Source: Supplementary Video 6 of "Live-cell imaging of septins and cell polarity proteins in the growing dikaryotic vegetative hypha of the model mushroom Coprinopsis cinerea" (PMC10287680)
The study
The authors tag septins (filament-forming GTP-binding proteins), cell polarity proteins and F-actin with fluorescent proteins and film them in living hyphae of a mushroom whose cells each carry two nuclei.

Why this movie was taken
In budding yeast, the kinase Cla4 helps regulate septin organization. Here its counterpart is filmed together with a septin in the apical cell of a dikaryotic vegetative hypha (strain Dik#13). Four panels show the same field: top left, CcCla4 tagged with EGFP (green; labelled EGFP-CcCla4 in the frames, CcCla4-EGFP in the paper); top right, the septin CcCdc3 tagged with mCherry (red); bottom left, merge; bottom right, bright field (BF). The tagged proteins are expressed alongside the native ones. Imaged on a Zeiss Axio Observer Z1 with a heated plate. The printed clock runs from 0000 to 02:01, apparently min:s (unit not stated). Scale bar 5 µm.

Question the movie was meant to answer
Where are CcCla4 and the septin CcCdc3 in the apical cell, how do their positions compare, and do they change over time?

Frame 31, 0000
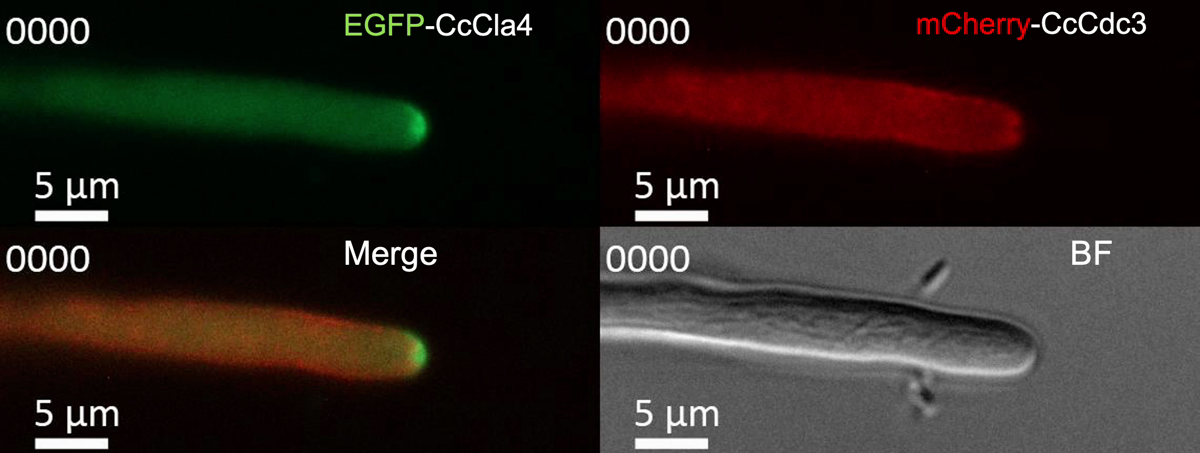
The apical cell of this hypha is built to grow at one end: in filamentous fungi generally, secretory vesicles carry membrane and wall-building enzymes to the tip, where Rho-type GTPases such as Cdc42 mark the site of expansion. Cla4 is a p21-activated kinase; in yeast it is recruited to the bud tip by active Cdc42 and a membrane lipid, and it phosphorylates septins, Cdc3 among them, so that they assemble into filaments and collars [PMC9028331]. Septins join into hetero-oligomers that polymerize on the inner face of the plasma membrane, where they can act as scaffolds or barriers. The movie asks whether kinase and septin share a site in the tip, and whether that arrangement holds over time.

At the start the cell is clearly polarized. CcCla4 is concentrated in a narrow cap at the apex, nearly three times brighter than its diffuse cytoplasmic pool, as expected if it is recruited to the growth site. CcCdc3 is distributed differently. It fills the cytoplasm with a mottled signal, is enriched along the lateral cortex, and forms two small patches on either side of the apex, about half a micrometre behind the brightest part of the kinase cap. The patches could be an optical slice through a collar around the growth site; individual filaments are not resolved. The smooth, rounded apex suggests a hypha ready to extend, but a single frame cannot show growth.

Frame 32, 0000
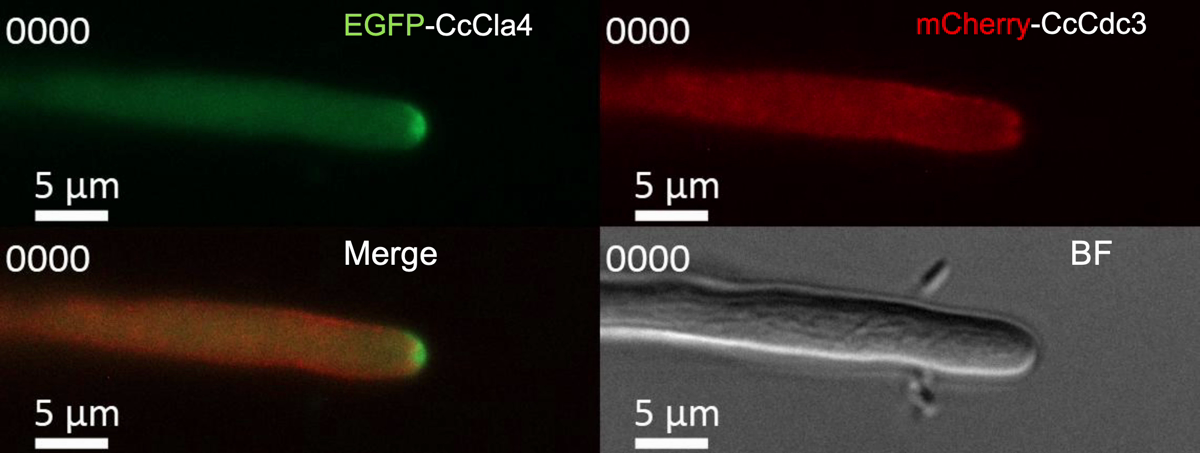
The apical cell did not visibly change: the clock still reads 0000 and the cell shows the same details, so this is the same instant. The apex has not advanced, the CcCla4 cap sits in the same place, and CcCdc3 keeps its two small patches beside the apex, at the rear of the kinase cap. Nothing can yet be said about growth rate or protein turnover.

The two proteins already appear to differ in where they concentrate rather than being strictly separated: kinase peaks on the growth axis at the very tip, septin just behind it and to either side, with some overlap between. A simple sideways shift between the channels could not put septin on both flanks at once. Later time points will have to show whether this arrangement persists and moves with the tip.

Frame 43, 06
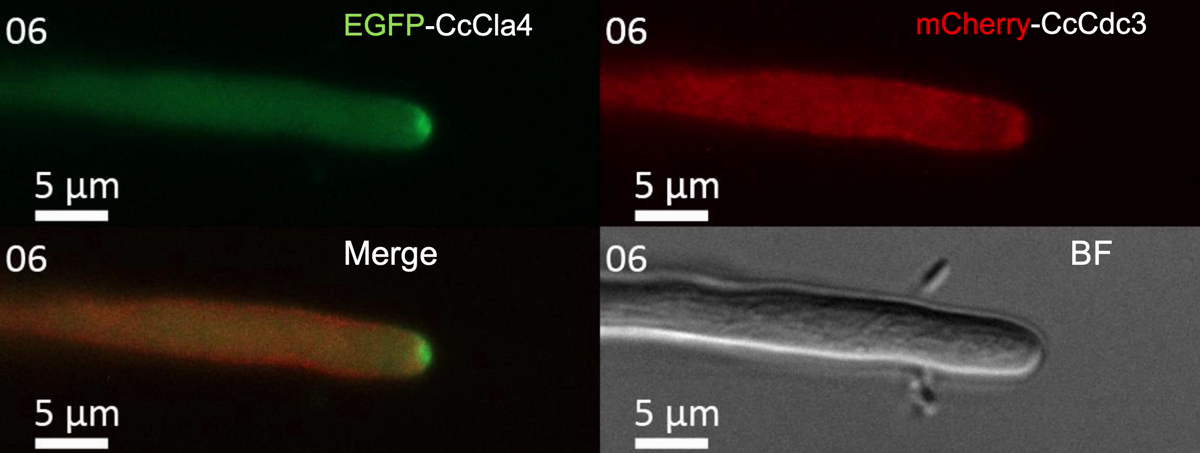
The apical cell is now extending, and CcCla4 stays at its growing front. The apex has advanced by about 0.33 µm in 6 s, close to 3 µm per minute, though that is a rough figure from one small step. The hyphal outline farther back stays in place, so this is new surface added at the tip rather than the whole hypha sliding.

The CcCla4 cap has moved forward with the apex and kept its shape and strength. The kinase is therefore probably held by continuous recruitment to the polarity site, with membrane-bound molecules exchanging with the cytoplasmic pool, though exchange itself is not measured here.

CcCdc3 has also kept pace with the tip, but its two patches have blurred into a broader band across the dome, still behind the kinase cap. This supports septin being carried or reassembled near the growth site within seconds. Septin still lines the lateral cortex in places, and the mottled pattern in the cytoplasm has shifted, which could reflect rearrangement, cytoplasmic movement or a slight focus change.

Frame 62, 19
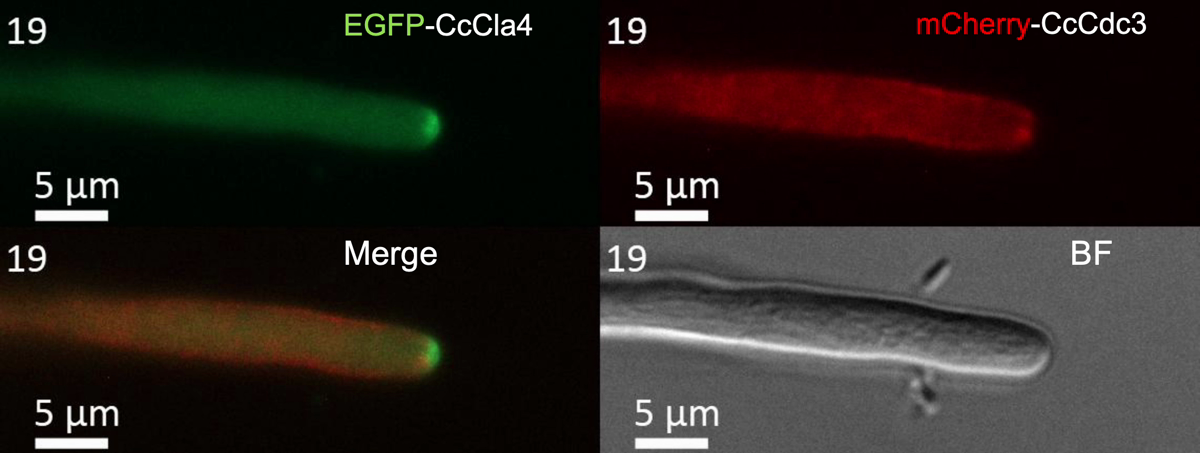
The apical cell keeps extending at a steady pace, and CcCla4 advances with its front. The apex gains about 0.6 µm in 13 s, close to 2.8 µm per minute, while the flanks stay in place. The CcCla4 cap stays centred on the apex at a similar strength, as expected if recruitment to the polarity site continually renews it as new membrane is added.

CcCdc3 also keeps pace, but its apical pattern is less stable. By 12 the band at the dome has resolved into a spot on each side of the apex, one clearly brighter; by 19 only the brighter flank stands out, at nearly twice the level of the nearby cytoplasm. The merge places this focus about half a micrometre behind the peak of the kinase cap and well off the growth axis. The two proteins thus seem to be neighbours with partial overlap. The tip moves too slowly for a short delay between the two exposures to create an offset that large, although some misalignment of the channels could contribute. Some septin patches along the lateral cortex stay put while others change in detail. Whether CcCla4 regulates any of them cannot be judged from position alone.

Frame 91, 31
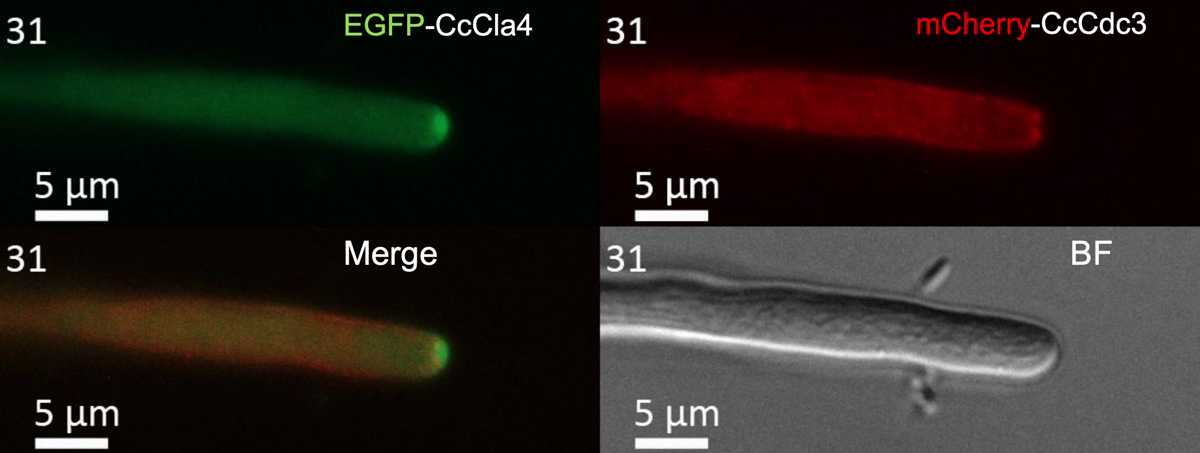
The apical cell keeps growing, and its CcCla4 cap moves forward with the new surface. The apex gains about 0.5 µm in 13 s, or 2.4 µm per minute, a little less than before but hard to separate over so short a step, while the flanks hold their position. The cap remains centred on the apex, which fits a polarity site maintained while membrane and wall are added.

CcCdc3 changes more at the tip. Its single focus is brightest at 25, on the same flank as at 19, and then by 31 gives way to patches of similar strength on both sides of the apex, at the rear and sides of the kinase cap. This could be an optical slice through a collar of septin around the growth zone, like the band that septins form just beneath the cortex behind the tip in another basidiomycete, Ustilago maydis [PMC2946335]. Small separate patches, or a focus shift, would look similar. Just behind the tip, the interior holds less CcCdc3 than the lateral cortex, strengthening the case for cortical septin here. The two proteins still look adjacent, with limited overlap.

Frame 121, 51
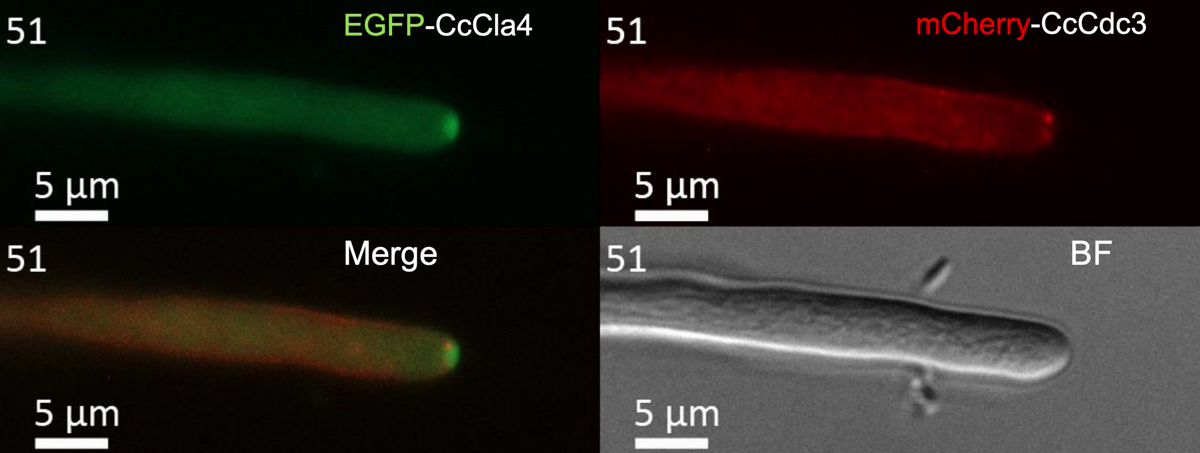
The apical cell keeps extending, while the septin beside its growth zone moves its strongest point from one flank of the apex to the other. The apex gains about 0.8 µm in 19 s with the flanks in place, roughly 2.5 µm per minute, the same within error as the last interval. The CcCla4 cap stays on the advancing apex but becomes smaller and somewhat dimmer after 38. The cytoplasmic pool dims much less, so bleaching alone is an unlikely cause; less kinase at the site or a small tilt of the tip out of focus are both possible.

CcCdc3 keeps its two-sided pattern to 38, weakens by 44, then by 51 shows its brightest focus so far, nearly three times the nearby cytoplasm, on the flank opposite the focus seen at 19 and 25, with weaker signal across from it. The merge places it at the edge of the kinase cap, partly overlapping. A uniform, stable collar is therefore unlikely; small septin assemblies that form and disperse, or a collar whose strongest part shifts, fit better. Farther back, the cytoplasm of the last several micrometres holds less CcCdc3 than the cytoplasm behind it, and this septin-poor zone keeps pace with the tip. CcCla4 shows no such step, so the zone is not simply thinner cell.

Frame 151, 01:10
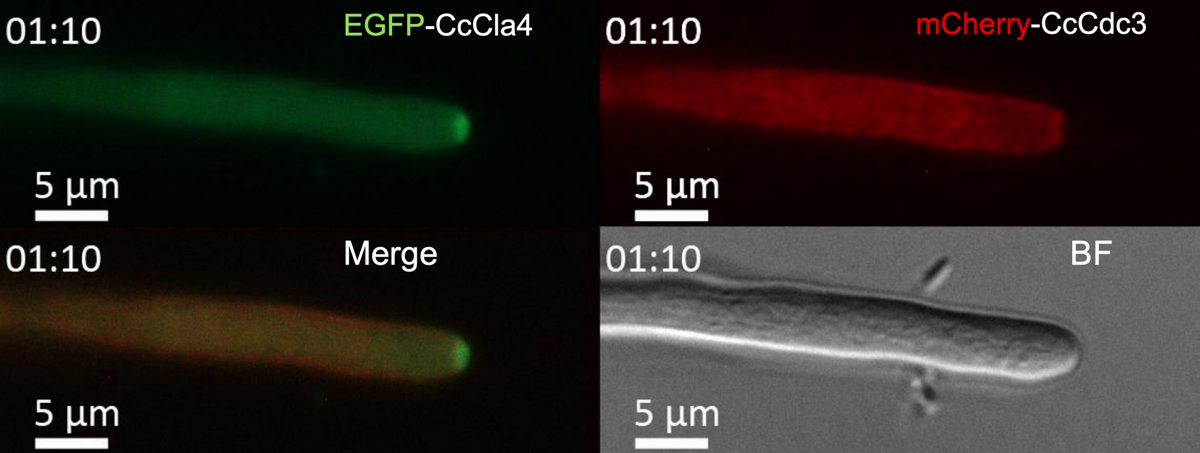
The apical cell keeps extending under its CcCla4 cap, while the bright CcCdc3 focus beside the growth zone disperses. The clock passes from 57 to 01:03, confirming that it reads minutes and seconds. The apex gains about 0.66 µm in 19 s, or roughly 2.1 µm per minute, somewhat slower than the 2.5 of the last interval, and the older flanks stay in place.

The CcCla4 cap advances with the tip. It is a rounded spot at 57, dims briefly at 01:03, and by 01:10 is back to its level at 51, now looking more like a crescent lining the dome. The recovery argues against progressive loss of kinase from the polarity site over this stretch.

The CcCdc3 focus fades in steps on the same flank: still distinct at 57, weak at 01:03, and by 01:10 replaced by a more even band across the tip, at or just behind the kinase cap. Septin probably reassembles there repeatedly, although an uneven collar passing through focus remains possible. The kinase cap thus persists through changes in its septin neighbour, so its maintenance does not seem to depend on a bright septin focus.

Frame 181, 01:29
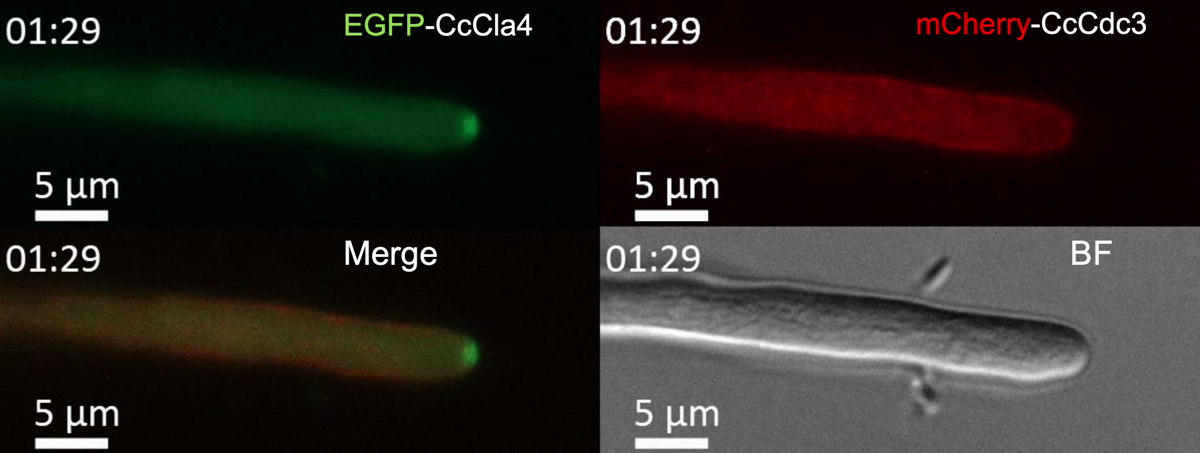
The apical cell keeps extending at about the same rate, and its CcCla4 cap stays at the front while the neighbouring septin weakens. The apex gains roughly 0.6 µm in 19 s, about 2 µm per minute, and the older flanks hold their position, so expansion is still confined to the tip. The cap is as strong relative to the cytoplasm as at 01:10, and slightly more compact. This could be a small change in how kinase is spread over the dome, or focus, but the polarity site is clearly maintained.

CcCdc3 keeps a faint edge at the tip until about 01:16, a small weak patch on one flank at 01:23, and by 01:29 only weakly outlines the rounded apex. This is the weakest apical septin so far, and it is lost relative to the nearby cytoplasmic septin, which keeps its brightness, so bleaching does not explain it; focus still might. Septin enrichment at the tip thus appears intermittent, and growth continues through a weak phase without a change of pace. Along the lateral cortex, CcCdc3 patches vary in detail from one exposure to the next, but several of the brighter ones stay at the same place on the older wall for tens of seconds. The apical septin, which must keep moving with the tip, remains the more changeable population.

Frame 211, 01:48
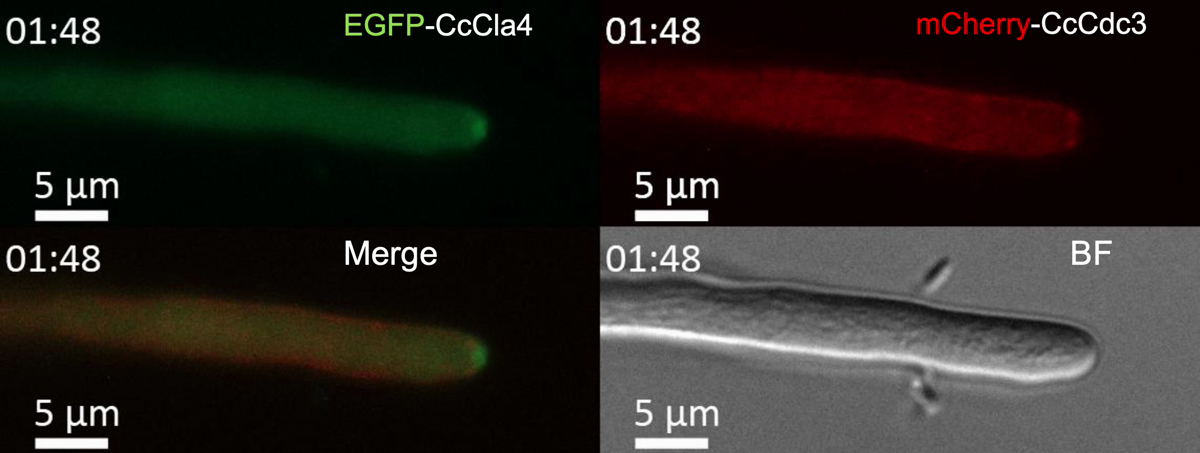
The apical cell keeps extending while septin gathers again beside the growth zone and the kinase cap weakens. The apex gains about 0.55 µm in 19 s, or 1.7 µm per minute, slightly less than in the last interval, while the older flanks stay in place.

CcCdc3 shows a small spot on one flank of the apex at 01:35, brighter by 01:42, and by 01:48 there is a patch on each side. Because this signal recovered, bleaching alone cannot explain the earlier weak phase; repeated assembly and dispersal remains likely, though focus could still contribute. The two patches now sit wider apart than at 31, on the shoulders of the dome, behind the CcCla4 cap and to its sides, with little overlap.

The CcCla4 cap stays on the advancing apex, but between 01:29 and 01:35 it drops in one step by about a fifth and does not recover by 01:48. The cytoplasmic pool hardly changes across that step, so this is not simple bleaching. Kinase may have left the apical membrane, or the tip may have tilted slightly out of focus; the reappearing septin patches argue against a large focus loss. A link between weaker kinase and stronger septin would be speculative from one such coincidence.

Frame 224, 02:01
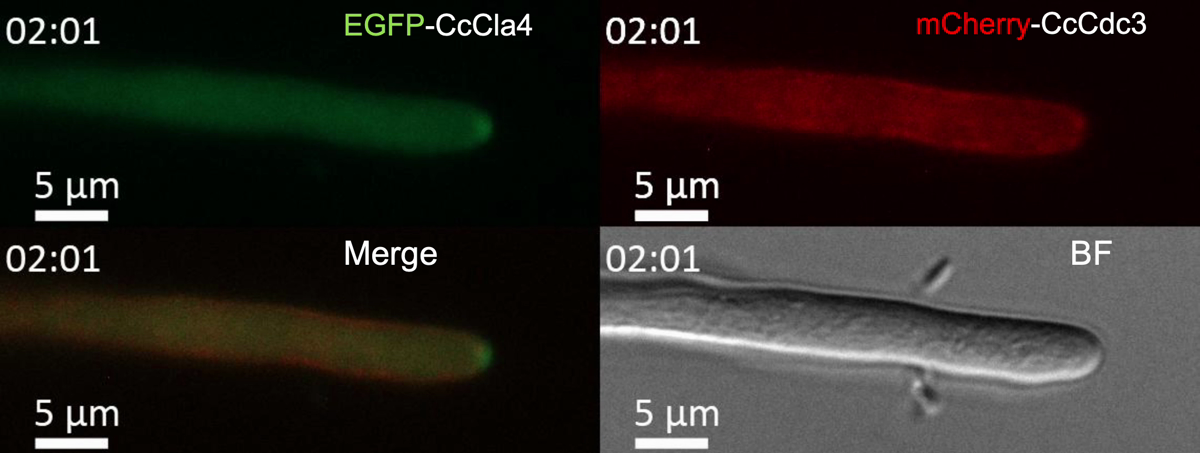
The apical cell keeps extending under a CcCla4 cap that is now clearly weaker, while the septin beside it changes shape again. The apex gains about 0.34 µm in 13 s, or 1.6 µm per minute, with the older flanks in place. Over the whole two minutes the tip has added about 4.4 µm, and CcCla4 has stayed with it, so the kinase follows the polarity site rather than any fixed patch of cortex.

The two CcCdc3 patches of 01:48 are broader and fainter at 01:54, still on both shoulders of the dome, and by 02:01 a single diffuse, slightly brighter signal lies close to the apex. This again suggests septin assembling and dispersing within seconds. CcCla4 looks much the same at 01:54 as at 01:48, then falls at 02:01 to its weakest, about 1.7 times the cytoplasm compared with more than 2.5 times at the start. A modest share of the fading over the movie can be bleaching, since the cytoplasmic pool has lost about a fifth, but the cap has lost about half. Kinase is therefore probably leaving the site, unless the tip is tilting out of focus. Position and timing show a kinase cap with changeable septin next to it; they do not show that CcCla4 controls CcCdc3.

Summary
This apical cell grows by adding surface only at its tip. CcCla4 marks that site, and CcCdc3 forms a weaker, changeable population just behind and beside it. From 0000 to 02:01 the apex advanced about 4.4 µm while the older flanks stayed in place. Growth slowed from about 2.6 µm per minute (to 51) through 2.0 (51 to 01:29) to 1.7 (after 01:29). CcCla4 kept a cap on the moving apex throughout, above a cytoplasmic pool, so it follows the polarity site rather than a fixed patch of cortex. In yeast, active Cdc42 and a membrane lipid recruit this kinase [PMC9028331]; that step was not seen here. The cap shrank and weakened, from about 2.6 times the cytoplasm early on to about 2.0 after 01:29 and 1.7 at 02:01. CcCdc3 filled the cytoplasm, was depleted in the cytoplasm nearest the tip, and formed patches along the lateral cortex, some lasting tens of seconds. At the tip it began as two patches flanking the apex (0000), was strongest on one flank at 19 to 25, two-sided at 31 to 38, brightest on the opposite flank at 51, a band at 01:10, nearly absent at 01:29, two-sided again at 01:48 and diffuse at 02:01. Septin probably assembles and disperses there repeatedly, though focus may contribute.

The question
The movie mostly answers where the proteins are. CcCla4 caps the extreme apex and stays there as the cell grows, from 0000 through 02:01, losing strength late. CcCdc3 is cytoplasmic, lines the lateral cortex and is intermittently enriched at the tip, typically about half a micrometre behind the peak of the kinase cap and on one or both sides of it, with partial overlap, best seen at 0000, 31, 51 and 01:48. At 01:29 the cap persists with little apical septin. So the two proteins are neighbours in the tip, and septin is the less stable. The two-sided views suggest an uneven collar, as in Ustilago maydis, where septins form a band behind the tip [PMC2946335]; in Neurospora, by contrast, tagged CDC-3 forms a cap at the apex [PMC3653863]. One optical plane cannot settle which applies here, and regulation by CcCla4 is not tested.

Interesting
First, growth slowed by about a third while the CcCla4 cap lost about half its brightness; the cytoplasmic pool lost only a fifth, so bleaching is not enough. Active polarity signalling may be declining, or light may be stressing the cell. Confidence is high for slowing in this cell, moderate for real kinase loss because the tip could tilt out of focus, and low for a link: two trends in one hypha will always correlate. In a companion movie of the same kinase, a cap dims and brightens again while its hypha extends, so a dim cap need not mean arrest. Track many tips at different light doses, including without fluorescence excitation.

Second, apical septin comes and goes, and its strongest point changes flank, within tens of seconds while growth continues. A bright septin focus may be unnecessary for moment-to-moment extension. Confidence is moderate. Test with fast z-stacks to exclude focus changes, FRAP, and septin depletion.

Third, septin concentrates beside the kinase rather than under its centre. In yeast, septins recruited by Cdc42 are shaped into a ring because exocytosis opens a hole in them [PMC3730058], and in Aspergillus fumigatus loss of Cla4 lets the septin AspB appear at most tips, suggesting the kinase helps keep it out [PMC4916205]. Either could shape this tip. Yet moment-to-moment kinase and septin strength showed no relation across the 20 time points, so a simple see-saw is not supported. Confidence is low. Inhibit CcCla4 or use a kinase-dead version, and separately block exocytosis, then ask whether septin fills the apex.

